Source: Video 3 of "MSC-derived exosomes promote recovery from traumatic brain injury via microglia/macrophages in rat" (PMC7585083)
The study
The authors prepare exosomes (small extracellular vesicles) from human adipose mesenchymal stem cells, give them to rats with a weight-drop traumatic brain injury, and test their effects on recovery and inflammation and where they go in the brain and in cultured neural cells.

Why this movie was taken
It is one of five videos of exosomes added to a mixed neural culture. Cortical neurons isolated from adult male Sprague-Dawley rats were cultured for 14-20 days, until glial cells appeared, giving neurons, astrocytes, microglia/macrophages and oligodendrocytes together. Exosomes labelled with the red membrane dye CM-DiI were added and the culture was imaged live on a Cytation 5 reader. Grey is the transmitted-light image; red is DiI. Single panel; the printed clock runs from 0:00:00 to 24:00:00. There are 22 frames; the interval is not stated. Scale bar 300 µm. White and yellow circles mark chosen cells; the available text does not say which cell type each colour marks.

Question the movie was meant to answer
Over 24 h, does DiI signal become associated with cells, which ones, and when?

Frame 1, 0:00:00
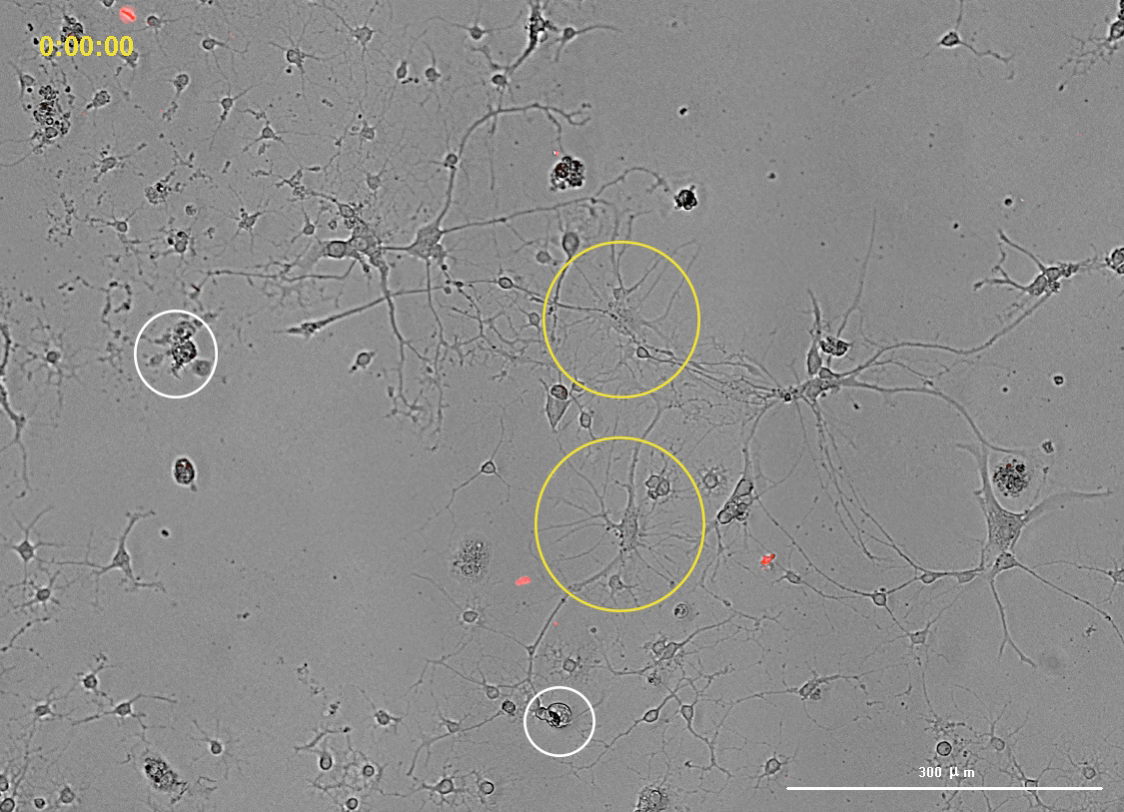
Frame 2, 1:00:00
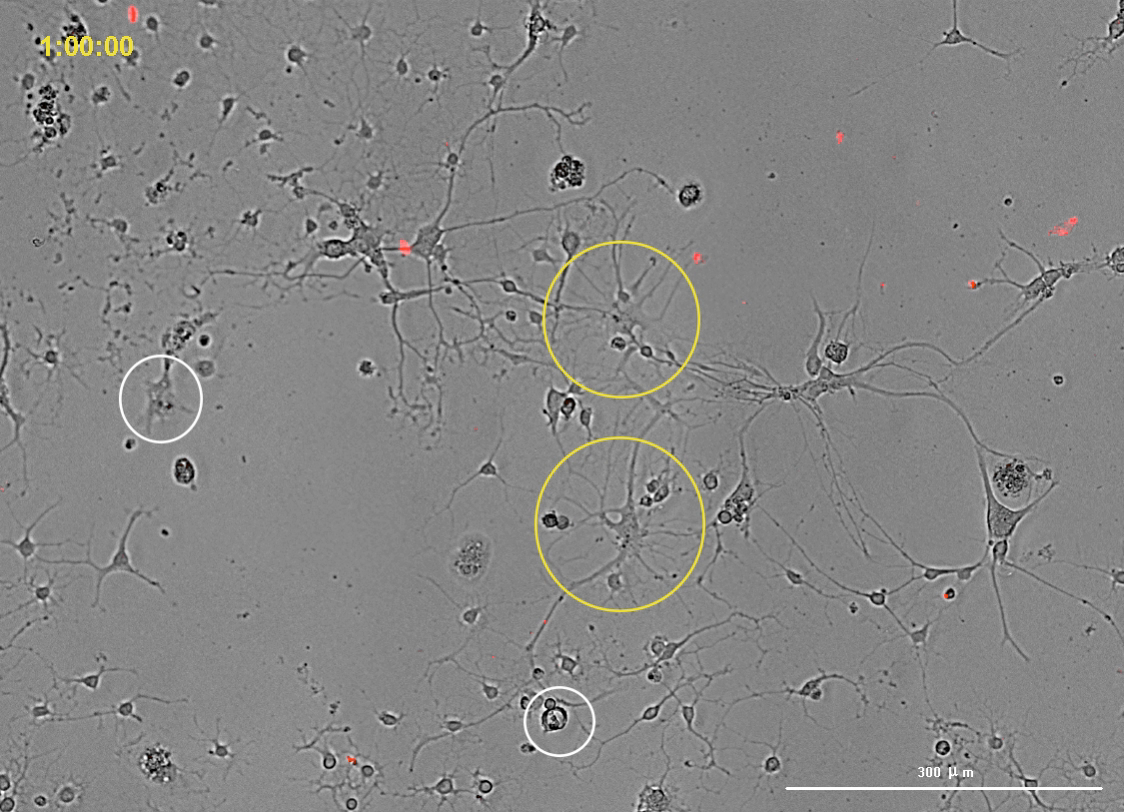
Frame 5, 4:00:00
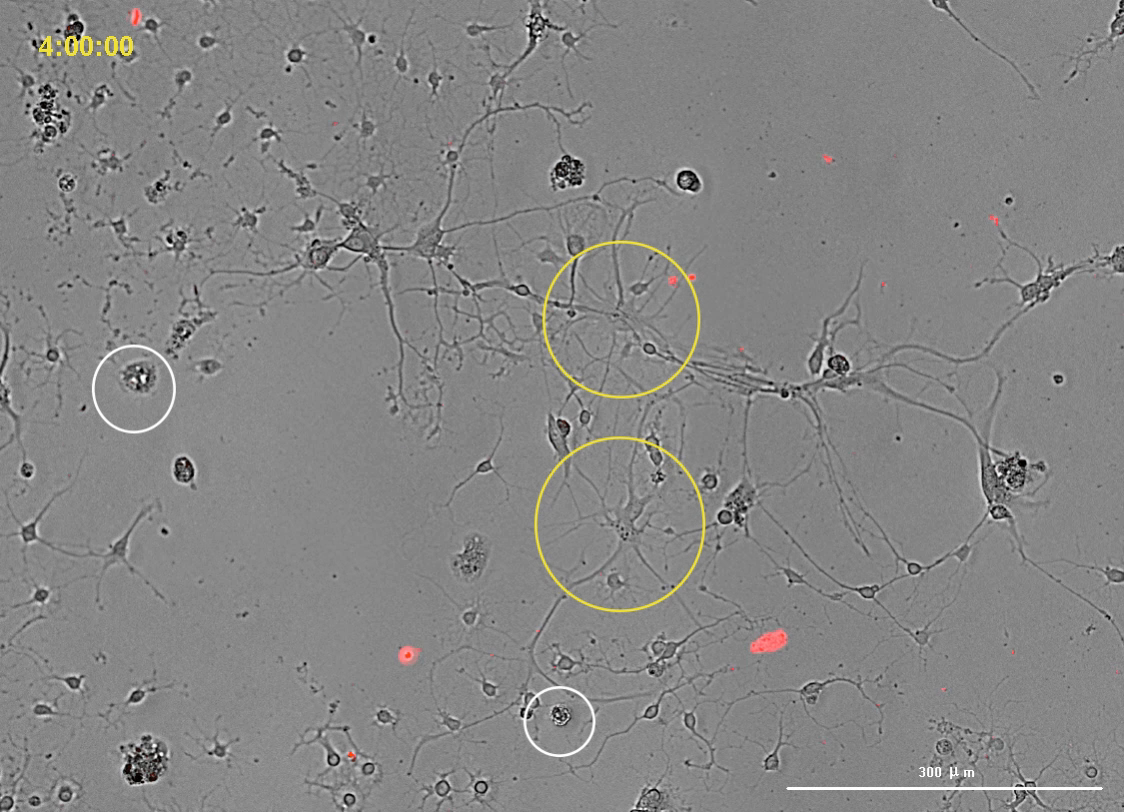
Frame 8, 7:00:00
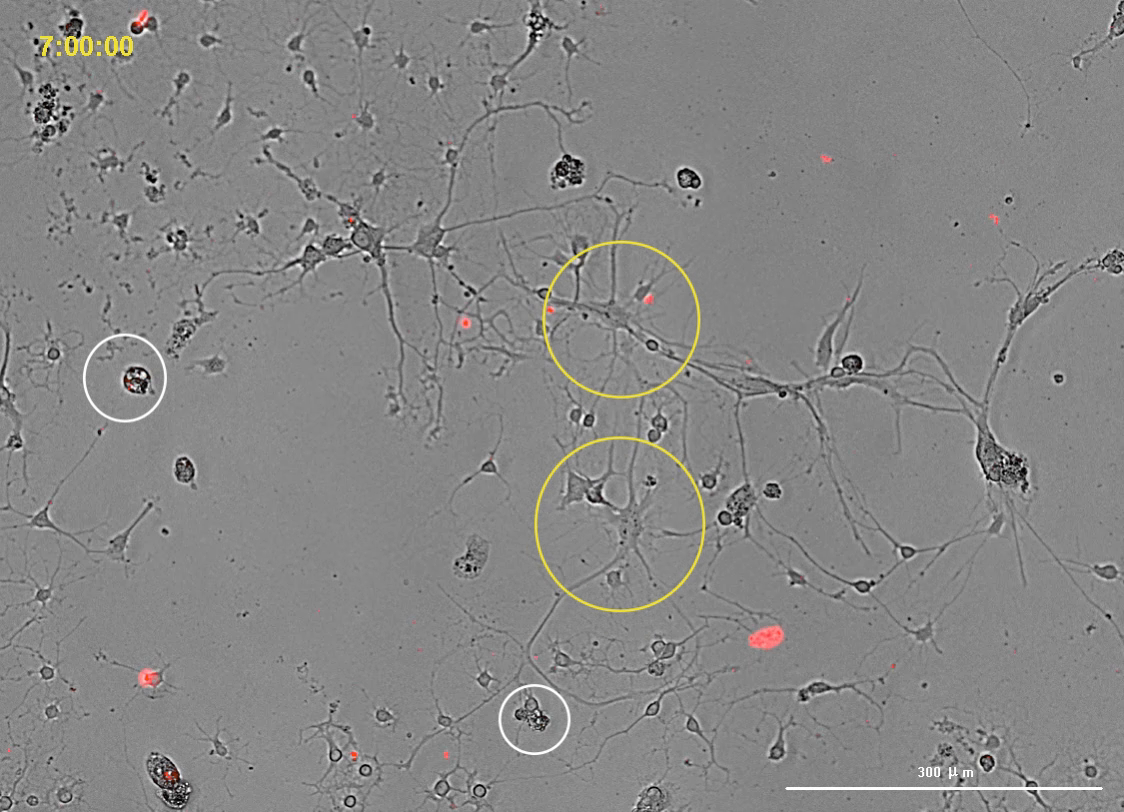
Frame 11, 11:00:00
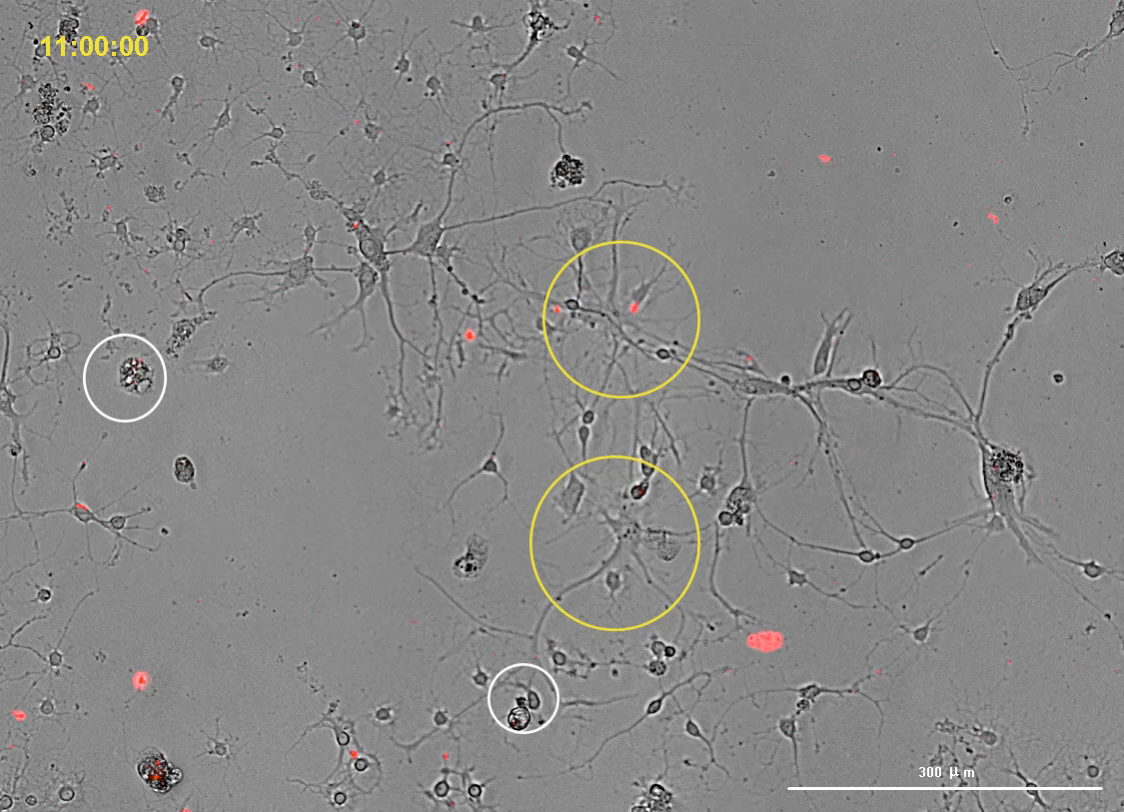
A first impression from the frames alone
DiI patch is drawn inward along a fine process over hours. Seen: a patch near the outer process tips at 1 h moves inward in steps (about 70 µm by 8 h in my notes), then slows and stays beside a small cell body. A second patch follows, and no small crawling carrier is evident. Known: actin flow can carry surface-bound particles inward along protrusions. Inference: process-bearing cells may capture exosome clumps far from the soma and deliver them inward, a slower route than phagocyte engulfment. Stopping beside the soma without obvious internalization suggests capture and entry could be separate steps.

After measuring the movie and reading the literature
Red clump hauled inward to a small cell
In a mixed brain-cell culture, one red-labelled clump about 10 µm across moved 71 µm almost straight inward over seven hours among thin cell extensions and stopped against a small branched cell; four similar approaches were found in three sister movies, but what pulls the clumps was not tested.

What cannot be shown comes first. These files allow no inhibitor, bead, membrane, lineage-marker or surface-quencher test, so what moves the clump, which cell owns the processes, and whether it is inside a cell are untested. The one available test of riding on a process was neutral: the clump is no nearer to dark ridges in neighbouring frames than random local points. Its path is 7-22° off the process direction and often runs between processes. The "second patch that follows" is in one frame only.

What is seen is solid. One DiI-bright clump, about 10 µm across, moves inward in seven consecutive hourly steps, 71 µm net on a 73 µm path. Random headings rarely give this (p about 1e-5, track chosen beforehand). Field drift is about a pixel or less, and two isolated substrate clumps stay within 4 px. The clump stops against a small process-bearing cell and remains within 9-20 µm of its centre to frame 13. Around 20-21 h that cell rounds and two cells appear; the clump is with one.

How common is it? Of 128 tracks in the four mixed-culture movies, 25 were directed, and 5 of 25, sorted by eye and unblinded, were clumps approaching a process-bearing soma without a visible phagocyte: one here, one in Video 2, two in Video 4, one in Video 5. Sixteen were cell-carried, in clusters or ambiguous, three had no clear target, and one was a bare-substrate hop of 26 px, which shows that clumps can move without a visible cell. Three of four other movies therefore repeat it, as a minority behaviour.

Adhesive capture with intermittent pulling by cell processes is the best explanation, about 60%. Steady actin flow is less likely because the mean, 0.17 µm/min, is about tenfold below the published 1-5 µm/min, though hourly frames cannot exclude bursts. Remodelling of the flat cell beneath, a hidden carrier and passive rolling remain.

The source paper reports total DiI per cell type and fixed images, not clump motion (text, Figure 4, Supplementary Figures 2 and 3, Table 1). The nearest opened paper is PMC3312890, where astrocytes in mixed cultures drag dead cells to the soma with their processes; vesicles on neurites and viruses on retraction fibres are related. What is left as new is the exosome-labelled cargo and its staying with one of two division products, in 2 of 2 apparent divisions. For a single clump that outcome is nearly unavoidable, so I score it low.

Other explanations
(1) Steady actin retrograde flow of a surface-bound particle: about 10%. For: inward direction and process geometry. Against: mean 0.17 µm/min versus published 1-5 µm/min, unless mostly paused; flow not measured.
(2) Remodelling or contraction of the flat cell's web between fibres: about 15%. For: web edges change in frames 1-5 and the patch lies between fibres. Against: it ends at the small cell and stays with it.
(3) Hidden motile carrier or small phagocyte: about 8%. For: most directed tracks elsewhere (up to 16 of 25) are cell-carried or ambiguous; hourly frames. Against: only a grainy particle of steady size is visible.
(4) Rolling, medium movement or chance: about 7%. For: the bare-substrate hop in Video 4 and other movers in the main movie. Against: seven consecutive inward steps, no field drift.
(5) The clump is dye aggregate or debris rather than exosomes: compatible with all; likely, since the vesicles peak at 101 nm.

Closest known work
Nearest, opened: PMC3312890. Time-lapse of mixed neural cultures; astrocyte processes adhere to dead cells and drag them toward the cell body before engulfment; in its Video S5 a neuron pulls a corpse in by a process. Same: capture-and-drag in mixed neural culture. Differs: corpses after scratch injury, identified astrocytes.
PMC8275823, opened: large vesicles move both ways on neurite surfaces, stop-and-go, maximum about 9 µm from contact in 20 min. Differs: single vesicles, neurons, short range.
PMC2518865, opened: HPV16 moves inward on filopodia and retraction fibres at 2.2 µm/min by actin flow and enters at the cell body, so capture separate from entry is known. Differs: virus, HeLa, tenfold faster.
PMC12803517, abstract only: exosomes induce filopodia.
Exosome surfing on filopodia is recalled, and two searches did not return that paper.
Left as new: the label (DiI-exosome clumps), the small unidentified process-bearing cells, and retention with one division product.

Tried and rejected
Second following patch: one frame only, rejected. Field drift: rejected. Ridge-distance test: neutral, and same-frame zeros are invalid because the patch itself is dark. First orientation run contaminated by the drawn ring, redone. Nearest-patch following of three further patches in the main movie hopped or moved, so stillness of substrate clumps is shown only for two isolated ones. Main-movie patch (562,307) drifts 28 px and (460,313) 26 px without a clear soma target. The main patch also moves back outward by about 23 px in frames 11-19, by then beside the small cell. No trend in summed red at the clump, so no sign of loading or loss.

